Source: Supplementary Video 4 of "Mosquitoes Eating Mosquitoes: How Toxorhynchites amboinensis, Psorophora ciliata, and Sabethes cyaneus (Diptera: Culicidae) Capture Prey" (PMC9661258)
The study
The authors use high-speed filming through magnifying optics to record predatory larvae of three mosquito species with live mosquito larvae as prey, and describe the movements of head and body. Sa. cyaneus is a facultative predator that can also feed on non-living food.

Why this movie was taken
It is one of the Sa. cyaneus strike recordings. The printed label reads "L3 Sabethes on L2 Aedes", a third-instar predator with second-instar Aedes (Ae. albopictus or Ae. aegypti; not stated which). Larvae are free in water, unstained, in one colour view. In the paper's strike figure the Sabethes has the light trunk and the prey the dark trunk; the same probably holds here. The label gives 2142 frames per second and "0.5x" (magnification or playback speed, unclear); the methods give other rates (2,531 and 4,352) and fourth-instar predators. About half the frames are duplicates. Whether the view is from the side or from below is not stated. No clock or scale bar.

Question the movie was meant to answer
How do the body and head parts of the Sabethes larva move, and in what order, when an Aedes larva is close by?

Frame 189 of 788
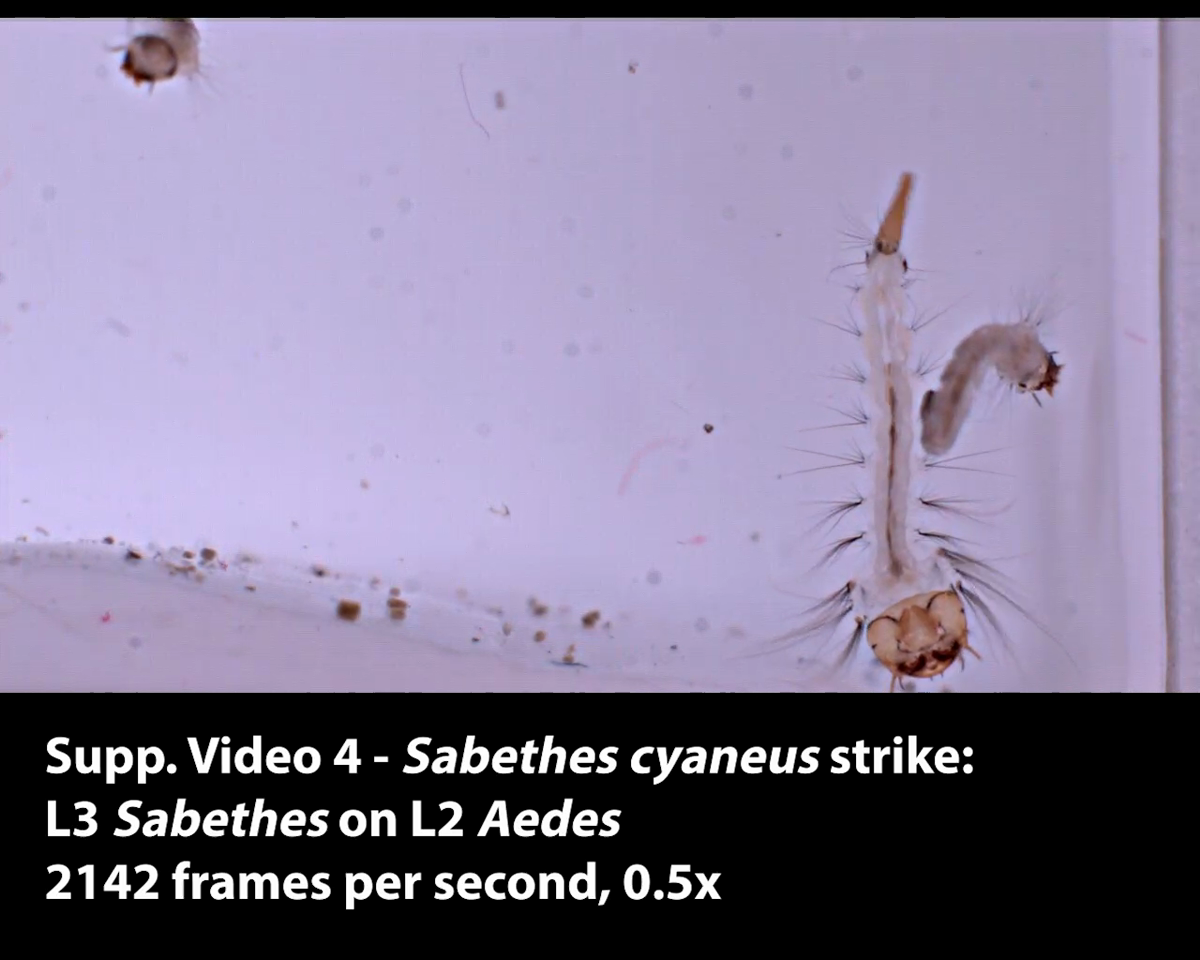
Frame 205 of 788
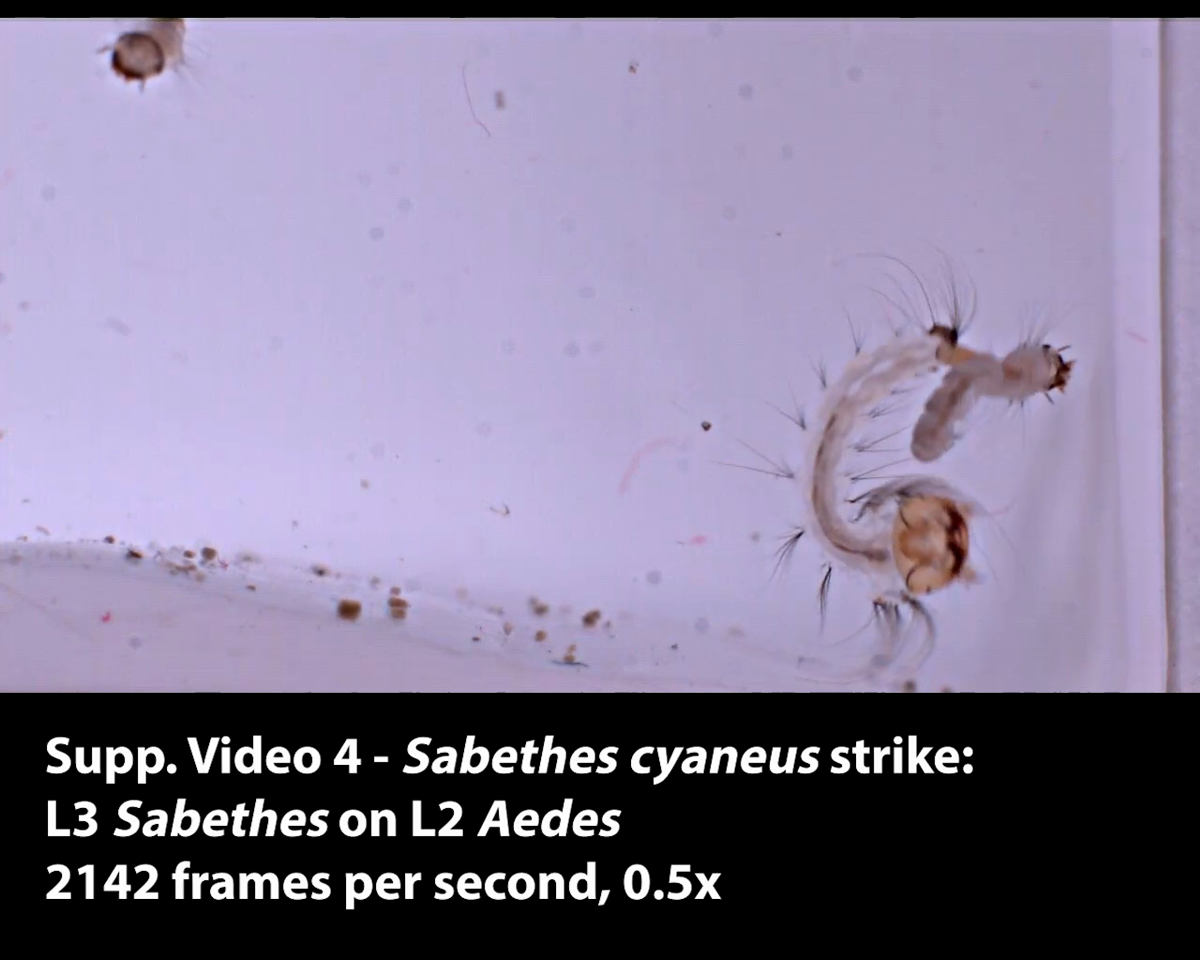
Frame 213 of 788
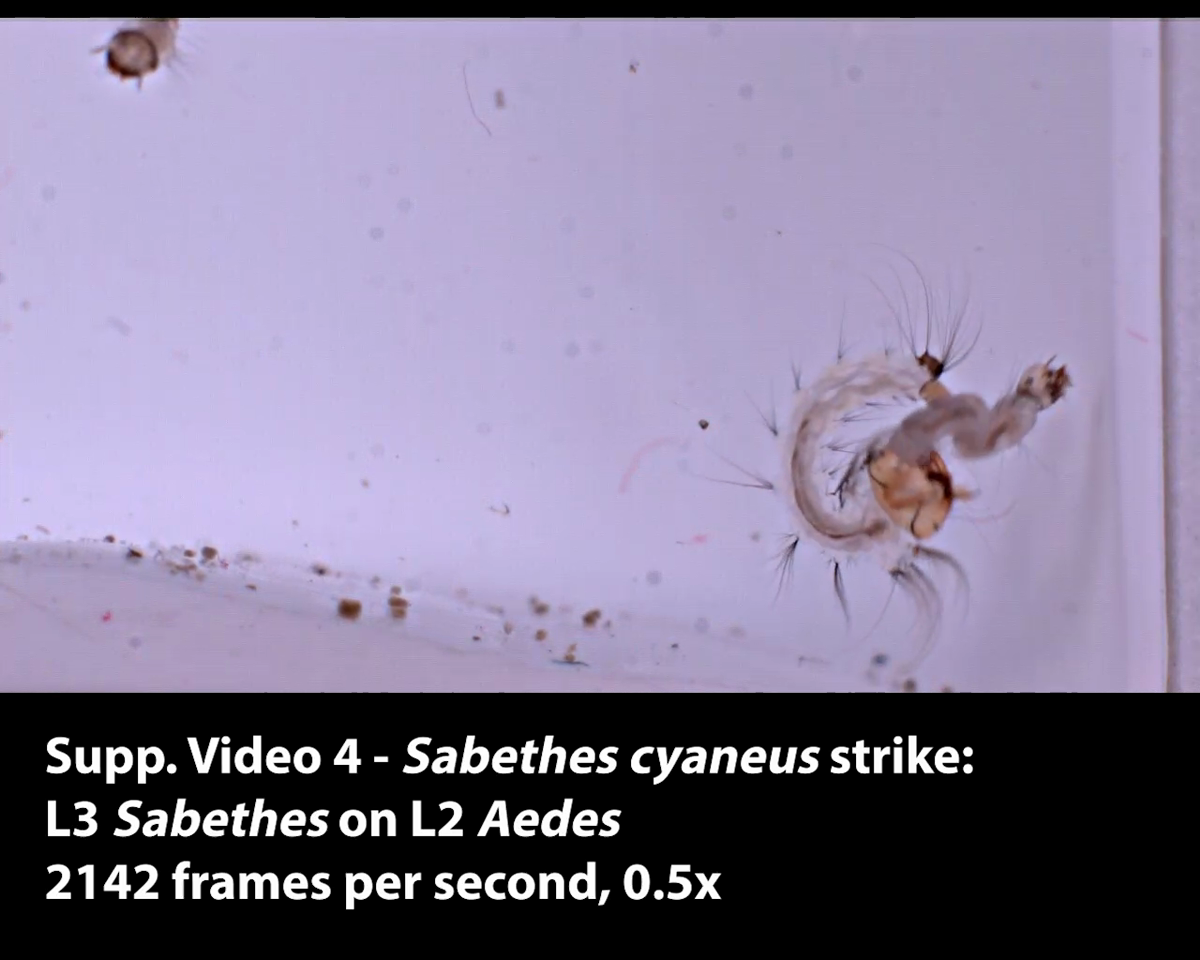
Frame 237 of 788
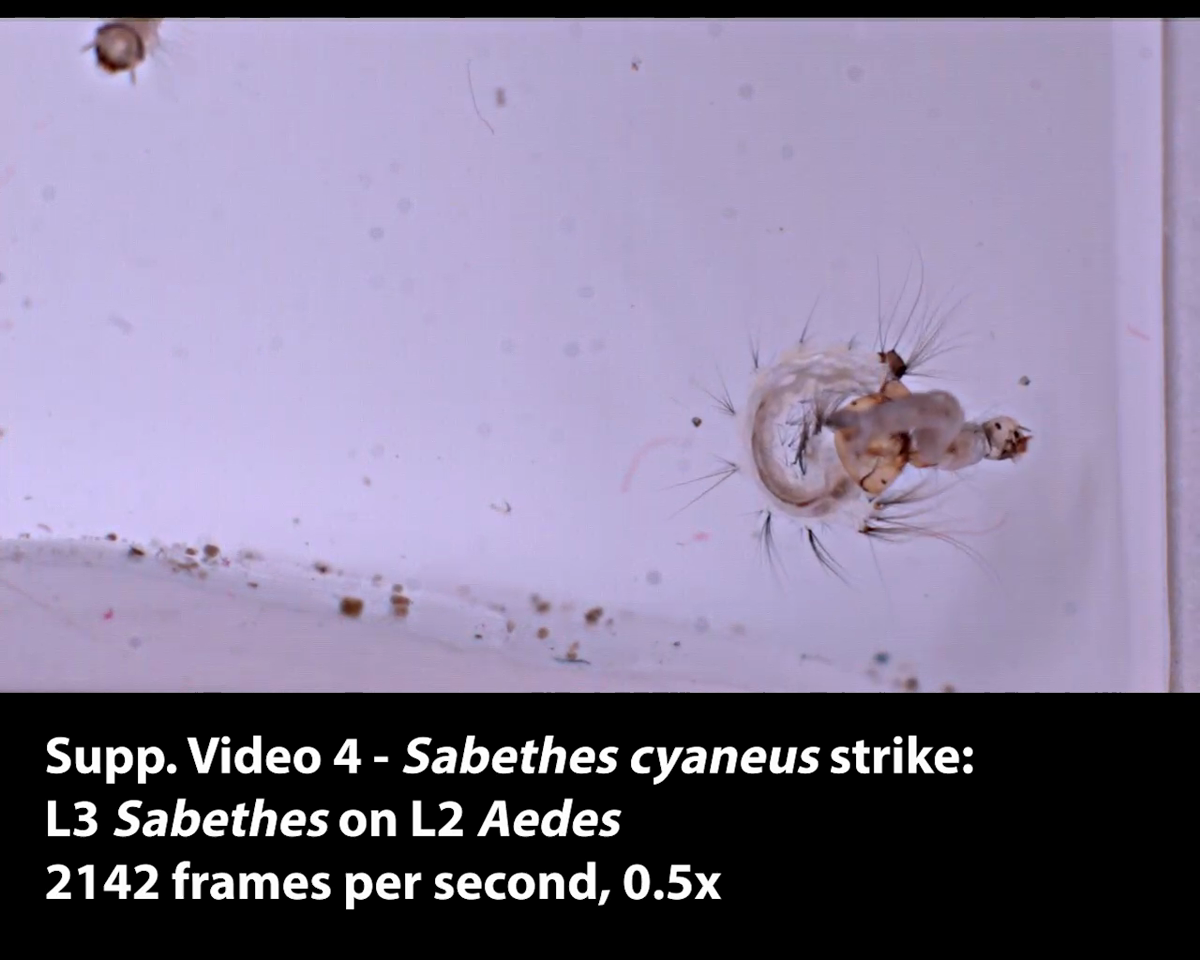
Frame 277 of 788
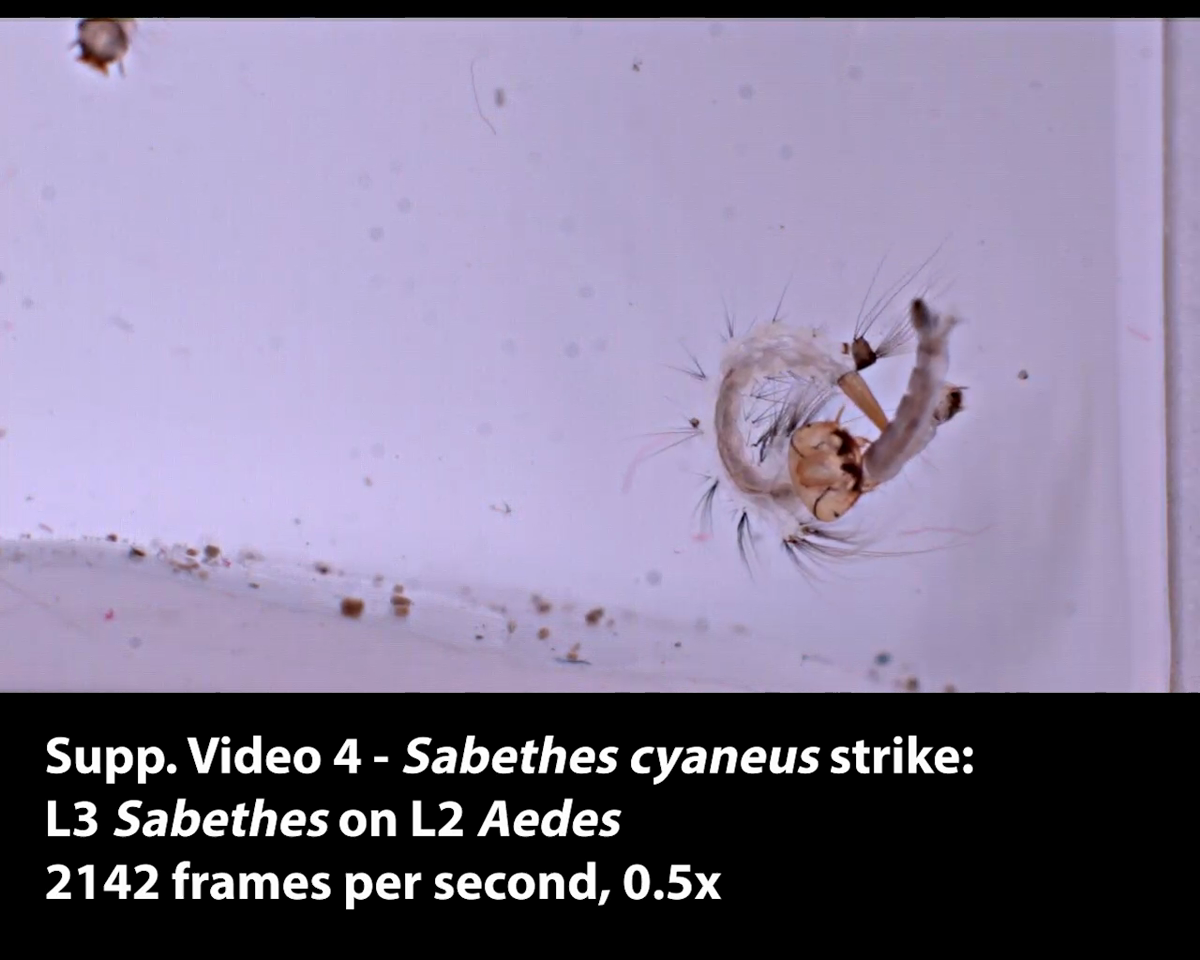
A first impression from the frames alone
The predator's tail seems to roll about its long axis during the strike and roll back through the start position during release. Seen: before the strike the siphon lies over the anal segment, as in a dorsal or ventral view. From about frame 203 to 337 the two stand apart as a V, with the siphon on the inner side of the curl and the anal segment with its setal fan on the outer side, while the head still shows a broad face. By 382 to 405 the siphon lies over the anal segment again, and by 427 to 513 the order is reversed, with the anal segment on the inner side. Known: the siphon of a mosquito larva arises dorsally on segment VIII, ahead of the anal segment, so a V in the image plane means the tail is seen more from the side. Inference: the curl is not purely a flat side bend. Oblique or uneven segmental muscles probably twist the hind trunk so that the siphon faces the prey, and untwist it later. If so, part of the outward siphon tilt that the notes read as relaxation is roll. Hinging of the siphon on its segment is an alternative.

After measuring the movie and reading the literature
Mosquito larva's tail rolls during strike
In one filmed strike, a predatory mosquito larva's tail end rolled by a few tens of degrees toward its prey and rolled back afterwards; the paper already says that the rear segments rotate in the strike, but not by how much or how they return.

A Sabethes larva catches prey by curling and hooking it with its siphon, the breathing tube on segment VIII. Behind it sits the anal segment with a dark saddle and setal fan. If the two separate sideways in the picture, either the tail has rolled or the parts have swung on their joints. The first reader proposed roll.

What was not tested comes first. There is one camera, roll was measured in one strike, and nothing bears on muscles.

The described sequence is there: siphon and saddle overlap at 181, separate with the siphon on the prey side at 193-337, overlap near 383, and are reversed at 427-513. A dark plate on each side of segment VIII gives an independent marker. In the curl the prey-side plate is hidden and the outer one turns face-on; later the prey-side plate turns face-on. Siphon hinging alone does not do that. Between the plates, the siphon base moves from about 0 (181) to +27 (321), -1 (353) and -22 deg (413-513), +-7. Head midline features stay within 6 deg of centre at 277-353, so the tail is twisted relative to the head in the curl.

Several measurements limit this. Plate spacing shrinks less than such angles predict. At 193-201 the siphon tilts 13-25 deg and the saddle has moved out while measured roll is about zero, so the first opening is probably joint movement. At 413-463 the eye span shrinks, so some head tilt is possible then. At frame 101 the saddle was already on the prey side, so the late reversal is mostly a return to that pose. The 'start position' is only the pose just before the strike.

Strike posture with siphon inside and saddle outside recurs in 2 of 2 scoreable other movies, S1 and S2, but both already have the parts apart at rest. The reversed order is absent in the one scoreable movie, S1. S3 and S5 have other orientations.

The paper says that the head and posterior segments rotated so that the saddle did not obstruct the siphon. Fig. 2 shows the posture; Fig. 3 keeps the saddle outside in every panel. Searches found nothing nearer. The main point is therefore in the source paper; the angles, the early joint swing and the return are small details from one animal.

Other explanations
1. Hinging of siphon and anal segment on segment VIII without roll. For: tilt and saddle shift come before measurable roll; comb spacing is less foreshortened than roll predicts; in S2 the siphon rim turns from ellipse to line by 287 while the saddle stays outside. Against: one plate of segment VIII is hidden and the other turned face-on. As sole cause 12%; as contributor 80%.
2. Whole-body roll or tilt. For: eye span shrinks at 413-463. Against: head midline stays within 6 deg of centre at 277-353 and moves opposite to the tail at 413-463. As sole cause 8%.
3. Drag on the setal fan. For: outward saddle shift during the fast sweep at 189-197. Against: still outside at 321 when motion is slow. As contributor 40%; no test of flow was possible.
4. Duplicated or spliced frames: change is smooth over many frames in the every-second-frame decode; under 1%.

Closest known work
Nearest, opened: PMC9661258 (source). Same: posterior segments rotate so that the saddle is clear of the siphon, and a siphon movement comes first. Left as new: approximate angles in one strike, siphon/saddle swing measurable before roll, and the return to a reversed order. PMC7693308 (Toxorhynchites review): opened, no match for twist, rotat, strike or Sabethes. PMC7865395 (dragonfly nymph strike): abstract only, labial strike. Linley 1990, cited by the source for head twisting in Toxorhynchites, was not opened. Five searches found nothing nearer.

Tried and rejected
Trunk-chord axis replaced by comb line; the chord gave near-zero roll at 427-485. Colour segmentation of the siphon merged with saddle and prey. Depth order from overlap colour undecided. An 'overshoot past rest' reading was dropped because frame 101 already shows the saddle on the prey side. My first statement that the head shows no roll rested on eye spots judged by eye; the measured test supports it for 277-353 and weakens it for 413-463.

